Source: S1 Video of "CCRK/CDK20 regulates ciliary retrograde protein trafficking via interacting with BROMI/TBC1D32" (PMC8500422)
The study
The authors use CRISPR/Cas9 to knock out the kinase CCRK (CDK20) in human hTERT-RPE1 retinal pigment epithelial cells, and test what CCRK and its binding partner BROMI do in primary cilia and in the movement of proteins within them.

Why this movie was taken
It adds live imaging to the pictures of fixed, stained cells. It shows the CCRK-knockout line #CCRK-2-4 stably expressing ARL13B(ΔGD)-EGFP (green), a modified form of ARL13B, a ciliary membrane marker, fused to EGFP. Cells were serum-starved for 24 h beforehand; in this study starvation is used to make cells grow cilia. Single panel, one green channel, confocal microscope. The printed clock runs from 0.6 to 360.9 min; the methods give one image every 5 min, but the number of distinct frames suggests slightly closer spacing. The scale bar is probably 5 µm, as in the matching figure stills; the movie itself does not state it. No label marks which end of the cilium is the tip or the base. No control cell is shown.

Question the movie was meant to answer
How do the shape and the ARL13B-labelled membrane of a cilium behave over several hours in a cell lacking CCRK?

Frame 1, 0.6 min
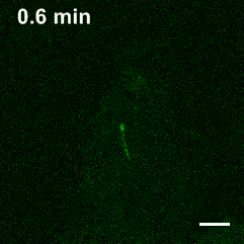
The system is a primary cilium, a single antenna that a starved, non-dividing RPE1 cell grows from its mother centriole. A microtubule axoneme forms its core, and a specialised membrane sheathes it. ARL13B(ΔGD)-EGFP marks that membrane; because the construct probably lacks the GTPase domain, it should disturb the cilium less than extra full-length ARL13B would. Intraflagellar transport (IFT) trains carry cargo to the tip, where they are remodelled and turn back toward the base. In other work, CCRK, which binds BROMI, activates the kinase ICK (CILK1), which promotes that turnaround; without ICK, cilium length is misregulated, often upward, and IFT proteins pile up at the tip [PMC12237634, PMC11412320]. The movie asks what happens over hours to the ciliary membrane when CCRK is missing.

At the start, this knockout cell already has an assembled, gently curved cilium, about 6 µm long if the bar is 5 µm. ARL13B-labelled membrane is uneven along it: one end swells into a bright bulb, while the shaft is thin and patchy. The bulb is probably the distal tip, swollen by material that was not returned, but no marker proves this, and a segment bending along the optical axis could also look bright. Faint diffuse reporter surrounds the cilium and ends at margins a few micrometres away, so it most likely outlines the cilium's own dimly labelled cell.

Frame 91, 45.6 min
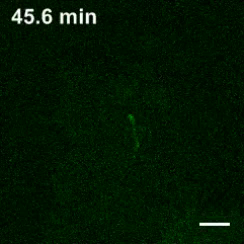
The cilium persists as a stable organelle: the cell neither disassembles it nor clearly lengthens it, and it stays about 6–7 µm long if the bar is 5 µm. ARL13B-labelled membrane remains concentrated at the same end through 35.6 min, which makes a momentary bend out of focus a less likely cause of the bulb and fits a lasting enlargement. By 45.6 min that bulb is dimmer, longer and slightly hooked, so its membrane may be spreading or its end curling; focus drift or bleaching could contribute, and one frame cannot settle this.

The opposite end changes earlier. From about 20 min it bends near its extremity, and a faint segment beyond the bend angles back. The cilium also shifts by about 2 µm. Its own dimly labelled cell is moving too, spreading its margin several micrometres on the side the cilium moves away from, so cell or centrosome movement probably carries it, since primary cilia lack the motors for active beating. The bend could be passive flexing near the base, but a flexible free tip there is also possible, so polarity remains unproven.

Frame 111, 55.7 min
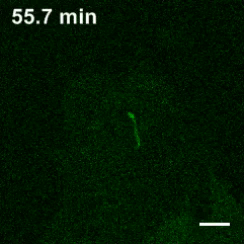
The cilium keeps its swollen, ARL13B-rich end, so the dimming at 45.6 min was no lasting loss or spreading of membrane. By 50.6 min the bulb is compact and bright again, and by 55.7 min it is an elongated knob tilted against the shaft. A rapid return like this argues against bleaching and fits a persistent swelling that tilts or moves through the focal plane, although membrane shifting between bulb and shaft could contribute.

ARL13B now marks the shaft more continuously. Probably more of the cilium lies in focus, because the whole length brightens together; new delivery of the protein cannot be excluded. The main shaft stays about 5.5–6 µm long if the bar is 5 µm, with only a short, faint bent segment beyond the opposite end, so neither growth nor disassembly is evident.

Diffuse reporter spreads away from the cilium, probably in a neighbouring cell extending or moving into view.

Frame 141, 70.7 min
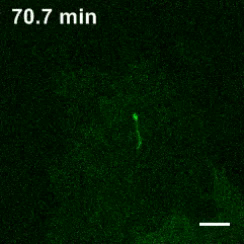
The cilium keeps its length while the ARL13B-rich bulb pivots on the shaft, so the swelling behaves as a discrete compartment joined through a narrow, flexible neck. At 60.7 min the bulb leans sharply away from the shaft and the neck almost loses signal, which could resemble the start of tip shedding (ectocytosis, seen in other work when ciliary cargo is not retrieved). The bulb stays attached, however: the neck is continuous again by 65.7 min, and by 70.7 min the bulb lies in line with the shaft, compact and bright. The gap was probably a thin neck or one leaving the focal plane.

The bulb swings sideways by nearly 1 µm if the bar is 5 µm, while the opposite end shifts little sideways. This mildly favours the bulb as the free distal tip, although the opposite end still flexes and its short hook is clear again at 70.7 min. Total length remains about 6 µm, with no sign of disassembly.

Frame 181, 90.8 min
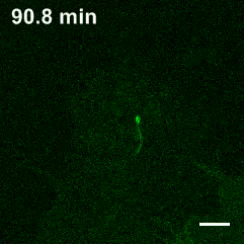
The cell keeps its cilium and the ARL13B-rich bulb stays attached, while the shaft changes from nearly straight with a hooked end to a smooth bow. The bulb is elongated at 75.8 min, smaller and fainter at 80.9 min, compact again at 85.8 min, and large and bright by 90.8 min. No fragment separates, so this weakens the idea of tip shedding and again favours a swelling that turns through the focal plane. The shaft near the bulb is fainter at 90.8 min, so some membrane could also have moved into the swelling, but one frame cannot separate that from tilt.

The short hook at the opposite end persists until 85.8 min; by 90.8 min the curve lies nearer mid-shaft and a longer segment extends beyond it. A microtubule axoneme bends elastically, so cell or centrosome movement is probably pushing or rotating it. The visible length is now about 6.5 µm if the bar is 5 µm, a small gain more likely from flattening into the focal plane than from growth. This large change of shape at the opposite end leaves polarity unresolved.

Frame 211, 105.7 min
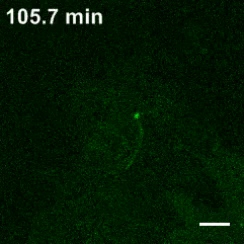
The cilium now exposes much more of its length. ARL13B-labelled membrane can be traced for about 6.5 µm at 90.8 min, roughly 9 µm at 95.8 min and about 10 µm by 100.8 min (if the bar is 5 µm), then no further by 105.7 min. Gaining over 2 µm in five minutes is probably too fast for axoneme assembly in a mammalian primary cilium, so a segment already present has most likely unbent or tilted into the focal plane. The earlier estimate of about 6 µm was therefore probably too low. A long cilium would fit loss of CCRK–ICK signalling, but there is no control here.

The exposed length appears at the end opposite the bulb, while the bulb moves only about 0.5 µm, which weakens the earlier hint that the bulb is the freer, distal end. The bulb becomes smaller and rounder. Its neck fades at 100.8 min and is only faint at 105.7 min, but bulb and shaft stay close and aligned, so shedding is not shown.

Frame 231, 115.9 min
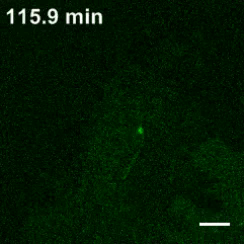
The cilium's own cell begins to draw back its margin beyond the bulb, and the cilium travels about 2 µm along its own axis in roughly the same direction, if the bar is 5 µm. The dim reporter that outlines this cell withdraws by about 2–4 µm from 105.7 to 115.9 min. The two ciliary ends move in turn: by 110.9 min the end opposite the bulb advances about 1.5 µm while the bulb lags, and by 115.9 min the bulb follows by nearly 2 µm and the opposite end barely moves. Cell or centrosome movement therefore probably carries the cilium, with the flexible axoneme taking up the slack. Because both ends can move, this does not settle polarity.

ARL13B signal leaves a gap of over 1 µm between bulb and shaft at 110.9 min. A faint curved link at 115.9 min barely exceeds the background, but the bulb has followed the shaft, so a thin neck that leaves focus probably still joins them; retreat of the underlying cell surface could have carried the bulb instead. The traced length, about 10.5 µm then 9 µm, probably varies with bending and tilt rather than true growth or shortening.

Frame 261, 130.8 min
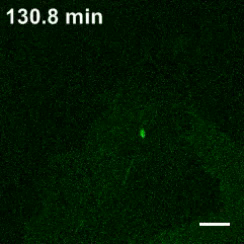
The CCRK-knockout cell keeps its long cilium, and ARL13B becomes increasingly concentrated in the bulb. At 120.9 min the bulb lengthens along the cilium to nearly 2 µm (if the bar is 5 µm) and tapers toward a nearly continuous shaft, which is compatible with attachment, although the last micrometre is close to background. By 125.9 min only a short tail leaves the bulb, and by 130.8 min about 3.5 µm between bulb and shaft has no clear signal.

The bulb stays at least as bright while the shaft dims, so bleaching alone is unlikely. The middle may bow out of focus, membrane may be moving into the bulb, or the neck may already be breaking. The bulb holds its place after 120.9 min, so nothing yet shows shedding, but continuity across the gap cannot be seen at 130.8 min.

The ends again shift in turn, by only about 0.6 µm each: the bulb first, then the opposite end by 125.9 min. The overall span remains about 9 µm, without clear growth or disassembly. The cilium's own cell continues to withdraw its margin toward the bulb by another 1–2 µm, so the surface around the swollen end is shrinking back.

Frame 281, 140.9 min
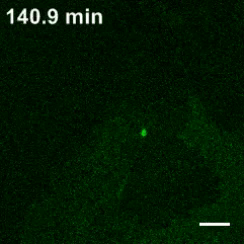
The ARL13B-rich bulb stays almost still while the cell's margin withdraws toward it and the visible shaft moves away from it. The shaft shifts little by 135.8 min, but by 140.9 min its far end lies about 2 µm farther out, if the bar is 5 µm, and the unlabelled gap widens from about 4 to 7 µm. The span from bulb to far end reaches about 11–12 µm, the longest so far. An increase of 2 µm in five minutes is again probably too fast for axoneme growth; either a slack or tilted cilium is being straightened, or the shaft is moving with its cell while the bulb is left behind. The cell's margin, which lay about 10 µm beyond the bulb at 90.8 min, is now only about 5 µm from it, after retreating about 3 µm in the last ten minutes.

The bulb becomes shorter and rounder and somewhat brighter, which fits turning or membrane gathering into it. Its stillness cannot prove attachment, because a shed vesicle could stick to the cell surface or the substrate. Shedding is now more plausible, but a thin, out-of-focus link remains possible, and the moment of any cut is not seen.

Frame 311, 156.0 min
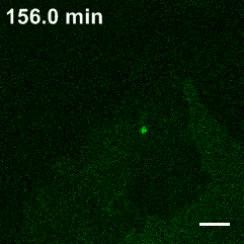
The ARL13B-rich bulb and the remaining shaft increasingly behave as two separate bodies. The bulb stays within about 0.5 µm of its place, if the bar is 5 µm, while the faint shaft, about 3–4 µm of it visible, is carried away. Its far end lies about 11.5 µm from the bulb at 140.9 min, 13 µm at 145.9 min and 14–15 µm at 150.9 min, and nearly 10 µm between them shows no signal. That exceeds the roughly 10 µm traced when the cilium looked nearly continuous. An axoneme cannot stretch this much, so simple straightening is now less convincing unless a long stretch had been hidden out of focus.

Probably the bulb was cut off, or trails on a membrane tether too thin to detect. The shaft stays embedded in the outline of the dimly labelled cell, beside a darker oval that is probably its nucleus, so it behaves as the cell-attached part and the bulb as a cut-off distal tip. By 156.0 min the shaft is very faint, but a patchy trace about 4 µm long persists at the same distance, so it has dimmed or slipped partly out of focus rather than disappeared. The cell's margin near the bulb has almost stopped retreating, about 4 µm from it.

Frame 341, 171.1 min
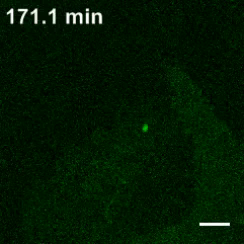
The ciliary shaft persists, well separated from the ARL13B-rich bulb, so it has not been disassembled. Only a faint trace hints at it at 161.0 min; a short line appears at 166.1 min, and by 171.1 min a curved trace is clear over about 4 µm (if the bar is 5 µm) and runs more weakly toward a speck nearer the bulb, about 7 µm in all. If this is one shaft, it begins about 10 µm from the bulb and ends about 16–17 µm from it. Its length is close to what a 9–10 µm cilium would keep after losing its swollen end, which strengthens the case for a cut-off bulb, although a hidden tether cannot be excluded.

The bulb moves only about 0.4 µm and changes from round to slightly elongated while staying bright, so its membrane neither disperses nor is rapidly degraded. If shed, it is probably stuck to a cell surface or the substrate. The brighter neighbouring cell pushes its narrow front a few micrometres farther by 171.1 min, on the other side of the darker oval from the shaft. The shaft itself lies in the dim cell, so the two cells should not be confused.

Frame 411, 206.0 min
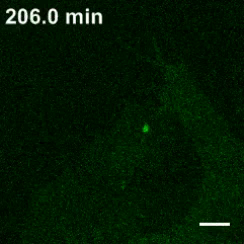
The ARL13B-rich bulb has become a stationary, persistent body. Over 35 minutes it stays within about 0.4 µm of its place, if the bar is 5 µm, and fluctuates only slightly in shape while remaining bright. Its membrane is neither dispersing nor being cleared. This fits a shed fragment stuck to a surface, but also a bulb still held by an undetected tether.

No continuous shaft can be followed now. Instead, isolated faint specks and a short streak appear about 10–17 µm from the bulb, at changing positions within the dim cell that carried the shaft. They may be parts of the shaft crossing the focal plane or vesicles, so they show neither disassembly nor return. Faint spots about 2 µm from the bulb from 186.1 to 195.9 min, and on another side at 206.0 min, do not form a convincing link.

That dim cell starts to change after about 190 min: its diffuse reporter on the side away from the brighter neighbour falls by about half by 206.0 min, while the neighbour's stays steady, so the sheet there is probably thinning before it withdraws. The neighbour's edge shows thin projections by 206.0 min, probably filopodia or retraction fibres.

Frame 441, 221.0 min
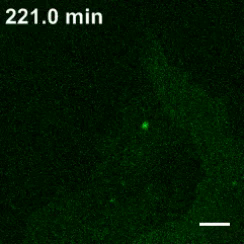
The cilium's dimly labelled cell now retracts quickly on its outer side, while the ARL13B-rich bulb stays compact, bright and in place. The cell's far margin, beside the area where the shaft was last seen, draws back about 6 µm between 211.0 and 221.0 min, if the bar is 5 µm. Loss of adhesion and contraction of the cortex would produce this. The bulb holds its place to 216.0 min, then shifts only about 0.4 µm by 221.0 min and looks rounder, so the retreating margin does not drag it along.

No continuous shaft returns. Two faint specks, about 10–13 µm from the bulb, are seen at 211.0 and 221.0 min but barely at 216.0 min. They lie in the dim cell and could be parts of the shaft crossing focus, but with no line joining them, vesicles are equally possible. A third speck lies in the brighter neighbour, which makes vesicles a little more plausible.

The neighbour advances at the same time: diffuse reporter fills the area where thin projections were seen at 206.0 min, which favours filopodia preceding a broader protrusion over retraction fibres.

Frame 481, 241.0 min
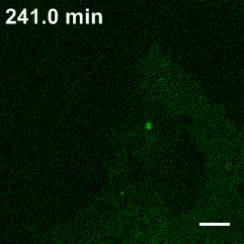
The cell that carried the cilium keeps withdrawing while the ARL13B-rich bulb stays an intact membrane body. Its outer margin draws back another 2 µm or so, if the bar is 5 µm, and diffuse reporter vanishes from the area it left. The bulb remains bright and compact and drifts only about 0.5 µm, mostly after 231.0 min. Slow drag by the surface it rests on or a pull through an undetected tether would both fit.

One small ARL13B-positive speck appears at every time point within the remaining dim cell, about 12–13.5 µm from the bulb, which suggests a lasting structure rather than unrelated spots crossing focus. It moves back and forth by 1–1.5 µm per interval while the bulb barely responds, so no taut link joins them. At 226.0 min a very faint curved trace, perhaps 3 µm long, may extend from it. The speck could therefore be the remaining cilium seen mostly end-on, but a vesicle remains possible.

The brighter neighbour stops its clear advance: its narrow front draws back slightly by 226.0 min and is broader by 231.0 min, probably alternating protrusion and retraction.

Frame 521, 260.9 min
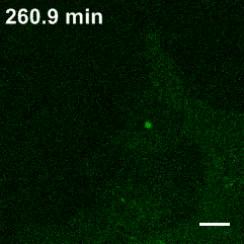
The ARL13B-rich bulb remains an intact, bright body and moves no more than about 0.3 µm in 20 minutes, if the bar is 5 µm, so its earlier drift has largely stopped. No visible link leads from it to a shaft, and its position still cannot separate a shed fragment stuck to a surface from a tethered bulb.

My claim of one lasting speck is weakened: it fades by 246.0 min and is not distinguishable at 250.9 min. A speck seen at 255.9 min is followed at 260.9 min by one nearly 3 µm away. Others appear elsewhere in the labelled cells, so moving vesicles are now at least as likely as the remaining cilium seen end-on.

Two labelled cells border a darker oval about 15 µm across. The brighter one is the neighbour, whose narrow front extends about 1.5–2 µm and thins. The dimmer one, which carried the cilium, is now a shrunken sheet whose outer margin draws back about another 1 µm. The oval still holds a little reporter, so it is probably part of this dim cell, perhaps its nucleus, with the bulb near its edge.

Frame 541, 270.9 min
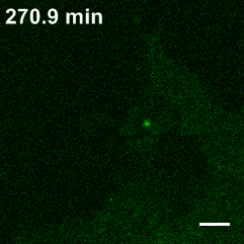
The ARL13B-rich bulb remains an intact membrane body while the cell that carried the cilium withdraws further around it. It barely moves until 265.8 min, then shifts about 0.4 µm by 270.9 min, if the bar is 5 µm. It looks slightly angular at 265.8 min and rounder again afterwards, probably from turning or a small focus change. No link emerges from it, so shed and tethered states remain hard to separate.

One faint speck is visible at all three times. It lies nearly 2 µm farther along by 265.8 min, if it is the same one, then hardly moves, about 14 µm from the bulb. The bulb does not follow, which again argues against a taut connection. A pausing vesicle or a cilium end seen in cross-section could both look like this.

The dim cell's outer margin draws back about another 2 µm, and its reporter thins between the bulb and the larger labelled area where the specks lie. The bulb is thus coming to sit on a small labelled patch at the edge of the retreating cell. The brighter neighbour's narrow front grows fainter without a clear advance.

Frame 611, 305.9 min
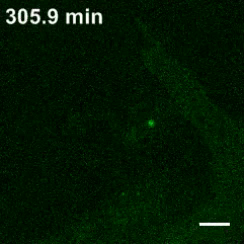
The cell that carried the cilium withdraws almost completely from around the ARL13B-rich bulb, leaving it on a small patch of weak reporter. Between this patch and the larger labelled cell body, reporter falls close to background by about 281 min, so at most very thin cytoplasm joins them. The bulb stays a discrete, bright body and creeps about 0.7 µm toward the brighter neighbour's band, if the bar is 5 µm, roughly half of that by 285.9 min. The patch is probably a remnant of the retreating cell or a thin process of it. It is too broad for a ciliary shaft, and no shaft reappears. A bulb that stays while its cell leaves is most simply a shed body stuck to the substrate or to the remnant, though a tether within the remnant is not excluded.

Specks keep changing in number and place. One shifts over 270.9–280.9 min and becomes indistinct; one is visible again at 295.9 min, and two, about 2.4 µm apart, lie roughly 12 µm from the bulb at 305.9 min. Others appear from 275.9 to 290.9 min on the far side of the dark oval. This favours moving vesicles over a single cilium seen end-on.

The neighbour's narrow front extends about 2–3 µm, mostly by 280.9 min, and tapers to a thin tip by 305.9 min.

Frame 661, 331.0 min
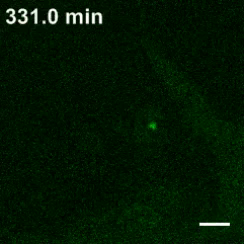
The ARL13B-rich bulb stays intact on an isolated patch of weak reporter, while the neighbouring cell now withdraws its narrow front. From 310.9 min the patch no longer joins any labelled cell at a detectable level. It probably is a remnant left by the cell that carried the cilium, and the hazy streak close to the bulb at 310.9 min belongs to it; it is too diffuse to call a shaft or tether. The neighbour's thin tip draws back about 3–4 µm by 315.8 min and a little more by 331.0 min, if the bar is 5 µm, reversing its earlier extension. This fits retraction of a protrusion, although thinning or a focus change could exaggerate it.

The bulb wanders by up to about 0.4 µm per interval, first toward the neighbour and then partly back, with a net shift of about 0.5 µm. It does not follow the retracting front, so neither strong adhesion to that edge nor a taut link to it seems likely. It becomes slightly broader and less round, probably by turning.

The paired specks are gone by 310.9 min, and no lasting one replaces them, as expected of moving vesicles.

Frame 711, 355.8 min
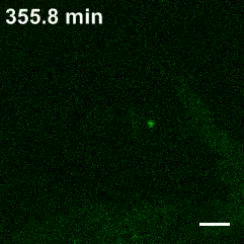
The patch of weak reporter around the ARL13B-rich bulb shrinks while the bulb itself persists, and the neighbouring cell continues to withdraw its front. The patch, bulb included, falls to less than half its area between 331.0 and 355.8 min and lies mostly on the side away from the neighbour. It looks like thin cytoplasm left by the cell that carried the cilium, now rounding up or dispersing, rather than a ciliary shaft. The bulb keeps nearly all its signal over the same time, so its membrane is not dispersing along with the patch.

The neighbour's visible tip draws back about 7 µm, if the bar is 5 µm: gradually until 350.9 min, then about 3 µm by 355.8 min. The adjoining side of its band also moves 1–2 µm away from the bulb. Adhesion release and actomyosin contraction probably drive this; thinning or a focus change could exaggerate the last step. The bulb only jitters by up to about 0.5 µm and ends about 0.4 µm farther from the band, so its position does not depend on that edge.

A faint speck about 6–7 µm from the bulb at 336.0–341.0 min soon disappears, as a passing vesicle would. No shaft returns.

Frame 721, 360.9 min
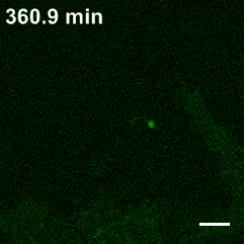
The ARL13B-rich bulb ends the movie as an intact membrane body, bright, compact and essentially stationary over the last five minutes. The patch of weak reporter beside it has shrunk to a faint, patchy curved trace about 2–3 µm long, which arches toward the bulb and leaves about 1 µm without clear signal, if the bar is 5 µm. Because it lies where the shrinking patch lay, it is most likely the last of that cell remnant, thinning to an edge or fibre. A membrane tether or a piece of ciliary shaft could look the same, and no later frame can test it.

The neighbour's front draws back perhaps another 1–2 µm without dragging the bulb. The nearest remaining labelled cell body, apart from that front, lies more than 10 µm from the bulb.

Over six hours, this knockout cell's cilium shows a persistent swollen end that becomes separated from its shaft as the cell margin retreats, and the cell then withdraws and leaves that end behind. This makes shedding of the bulb the most likely reading, though no cut is seen, and without a control it cannot be attributed to CCRK loss.

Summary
A primary cilium is a microtubule axoneme sheathed by specialised membrane, here marked by ARL13B(ΔGD)-EGFP. IFT trains carry cargo to its tip and back. In other work CCRK, through ICK, promotes the return step; losing either makes IFT proteins pile up at the tips and often lengthens cilia [PMC12237634]. ICK-knockout RPE1 cilia are listed among those that release vesicles from the tip [PMC9438925].

This knockout cell, outlined by dim diffuse reporter, already has a cilium with a swollen, ARL13B-rich end at 0.6 min. The bulb pivots on a flexible neck around 60.7 min. By 100.8 min about 10 µm of cilium is exposed, if the bar is 5 µm, probably by unbending rather than growth. From about 100 to 150 min the cell's margin beyond the bulb retreats about 8 µm. During this time the neck is last clear at 105.7 min, is doubtful at 110.9–120.9 min and is lost from 125.9 min. The shaft then moves away with the cell while the bulb stays put; its far end is about 14 µm from the bulb at 150.9 min and about 16 µm at 171.1 min, where a shaft of roughly 7 µm is last traced. From about 190 min the cell retracts its outer side by over 10 µm, and by about 281 min it has left the bulb on a small, shrinking patch of weak reporter. The bulb remains bright and compact to 360.9 min, while a brighter neighbouring cell extends and then retracts its edge.

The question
The movie answers much of it. It shows a mostly passive, flexible cilium whose membrane is unevenly shared between a lasting bulb and a thin shaft (0.6–120.9 min), followed by their visible separation (125.9–171.1 min) and a bulb that lasts to 360.9 min after its cell withdraws. The bulb was most likely shed as a large vesicle from the tip: the separation exceeds the longest traced cilium, a long stretch between the parts shows no signal, and the shaft goes with the cell. The paper's second movie of this line, titled as vesicle formation, also shows rounded ARL13B-positive bodies left nearly still, finally outside the cell, as the cell and its cilium move off. No moment of cutting is seen, though, and a thin tether remains possible. The tip is not labelled, true length cannot be measured, and both movies are of knockout cells, so the behaviour cannot be attributed to CCRK loss.

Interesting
1. Separation coincides with retreat of the cell margin. Cell movement may pull an adhering tip until its neck breaks, or scission may come first and movement only reveal it. I am sure of the relative movement and unsure of the cause. In other cilia, including those of BBSome-deficient RPE1 cells, tip shedding depends on actin within the cilium [PMC11724091]. A centriole marker, a ciliary F-actin marker and blocked migration would test this.

2. The bulb, roughly 1 µm across, is larger than the 350–500 nm usual for ciliary ectosomes [PMC9438925], though glioma cells overexpressing ARL13B shed bodies over 1 µm [PMC6219037]. It persists for over three hours, losing perhaps a quarter of its signal. It may resist uptake, or be too firmly stuck to be taken in. Bleaching the bulb would test continuity, since recovery would imply supply; a pH-sensitive surface tag would reveal uptake.

3. The bulb's signal rises by very roughly 40% from 95.8–115.9 to 140.9–181 min while the shaft dims, so membrane may drain into the bulb before or during separation. Confidence is low, since a focus change explains it too. Photoconverting shaft ARL13B, with an axoneme marker, in control and rescued cells, would test this.

